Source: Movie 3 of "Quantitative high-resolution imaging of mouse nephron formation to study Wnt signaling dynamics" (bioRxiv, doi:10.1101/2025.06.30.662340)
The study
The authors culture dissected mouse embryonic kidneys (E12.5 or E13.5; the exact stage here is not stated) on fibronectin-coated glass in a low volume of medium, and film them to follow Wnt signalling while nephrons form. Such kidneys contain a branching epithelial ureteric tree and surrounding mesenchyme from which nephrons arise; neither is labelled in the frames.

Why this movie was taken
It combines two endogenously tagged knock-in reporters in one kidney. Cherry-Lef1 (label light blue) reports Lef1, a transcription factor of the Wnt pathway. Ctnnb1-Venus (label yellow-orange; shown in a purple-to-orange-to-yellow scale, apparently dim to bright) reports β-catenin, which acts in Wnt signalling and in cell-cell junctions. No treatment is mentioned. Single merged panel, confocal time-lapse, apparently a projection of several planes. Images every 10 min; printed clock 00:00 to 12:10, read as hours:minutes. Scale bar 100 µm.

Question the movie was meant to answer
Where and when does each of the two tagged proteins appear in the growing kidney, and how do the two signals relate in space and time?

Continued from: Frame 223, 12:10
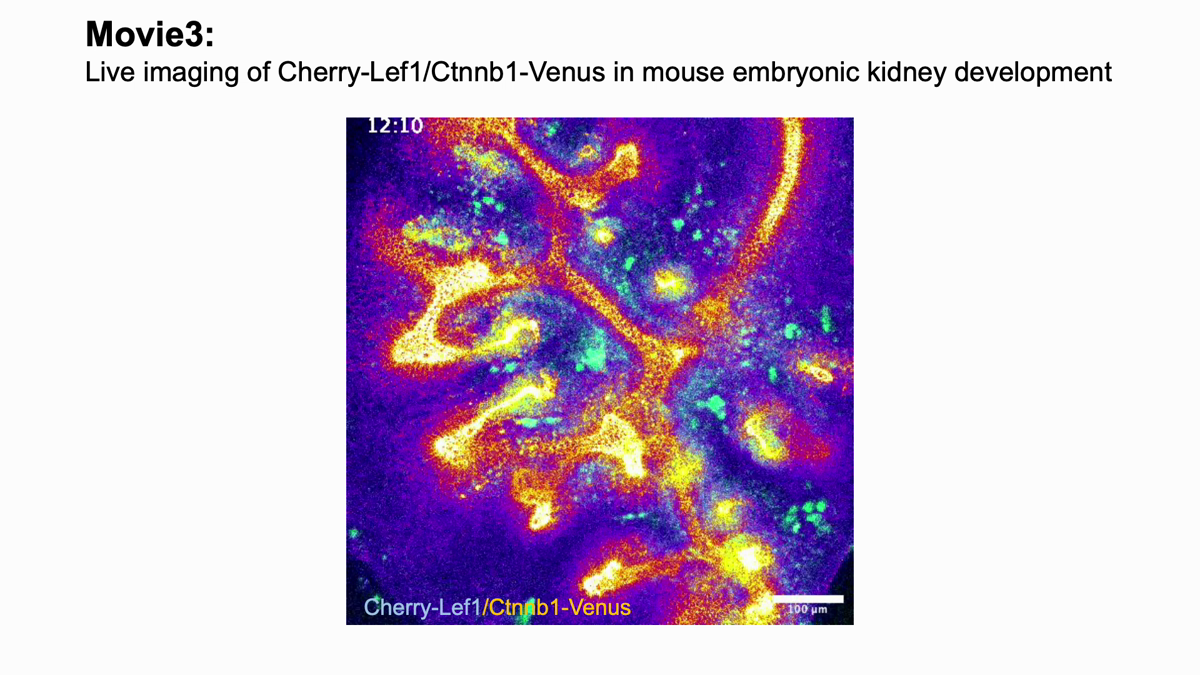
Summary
The kidney builds nephrons where branching ureteric epithelium induces neighbouring mesenchyme. In other work, Wnt9b from the branches starts this (PMC3928513), and β-catenin acts with TCF/Lef factors in responding cells while also supporting cadherin junctions.

At 00:00 Cherry-Lef1 already marks patches beside β-catenin-rich structures, probably ureteric branches. The patch beside the long branch has little Ctnnb1-Venus enrichment, gains a faint line after about 40 minutes, and has a continuous arc by 03:10 that thickens by 06:20. A second patch, under the upper forked branch, is faint at 00:00 and distinct by 04:50. Its β-catenin line starts at the ureteric tip at about 04:00, spans the patch by about 05:30 and strengthens by 08:00. Both probably show mesenchyme becoming epithelium, with Lef1 persisting. A short interior arc within its own Lef1 patch is probably a further nephron. By 09:40 several interior bodies have β-catenin centres within Lef1 halos, like renal vesicles, and one elongates by 12:10.

The ureteric tree reads as a connected network by 11:10, joined to a long, smooth, unbranched tube that is probably the ureter. Because the explant spreads throughout, flattening probably reveals much of this tree; true growth cannot be separated from it. The ureter, visible from the start, brightens severalfold too, so a brighter nephron core alone does not prove stronger junctions.

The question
The movie answers this partly. Ctnnb1-Venus is strongest in the ureteric tree throughout and later in the cores of forming nephrons. Cherry-Lef1 concentrates in patches beside the branches, with weaker haze in the interior, and is not clearly enriched in the branches themselves. Lef1 precedes visible β-catenin enrichment in two precursors, by about 40 minutes in one and about four hours in the other; both were already Lef1-positive at the start, so the true lead is longer. Afterwards the signals adjoin or overlap. The interior nephrons are a weaker test of order, since the two signals may have come into view separately as the tissue flattened. Nuclear and junctional β-catenin cannot be separated, so β-catenin's part in Wnt signalling remains unresolved.

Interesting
1. In the second precursor the β-catenin streak starts at the ureteric tip and lengthens through the Lef1 patch over about 1.5 hours; the first precursor's line appears along its length without a clear direction. Junction building may spread from the distal end, where nephrons join the tip and β-catenin activity is highest in other work (PMC4337611). Confidence is moderate for the lengthening and low for a real connection, because projection can make separate tissues look continuous. Three-dimensional imaging with a ureteric lineage label and a laminin stain would test it.

2. In the elongated interior nephron, Cherry-Lef1 lies mainly along one end and flank at 11:10 and remains beside the core at 12:10. This could be early proximal-distal patterning. Confidence is low, since tilt could produce it. Staining the same nephron for distal and proximal markers, or changing Wnt activity during culture, would test it.

3. The compact bright bodies carry almost no Ctnnb1-Venus. Most that can be followed for an hour stay within about 10 µm of where the tissue carries them, and about one in twenty moves beyond 20 µm. They may be macrophages, which migrate in cultured kidneys and mostly lie along vessels (PMC6374076), or autofluorescent blood cells; fast movers may have been lost from tracking. A macrophage reporter and a control kidney without Cherry would distinguish these possibilities.

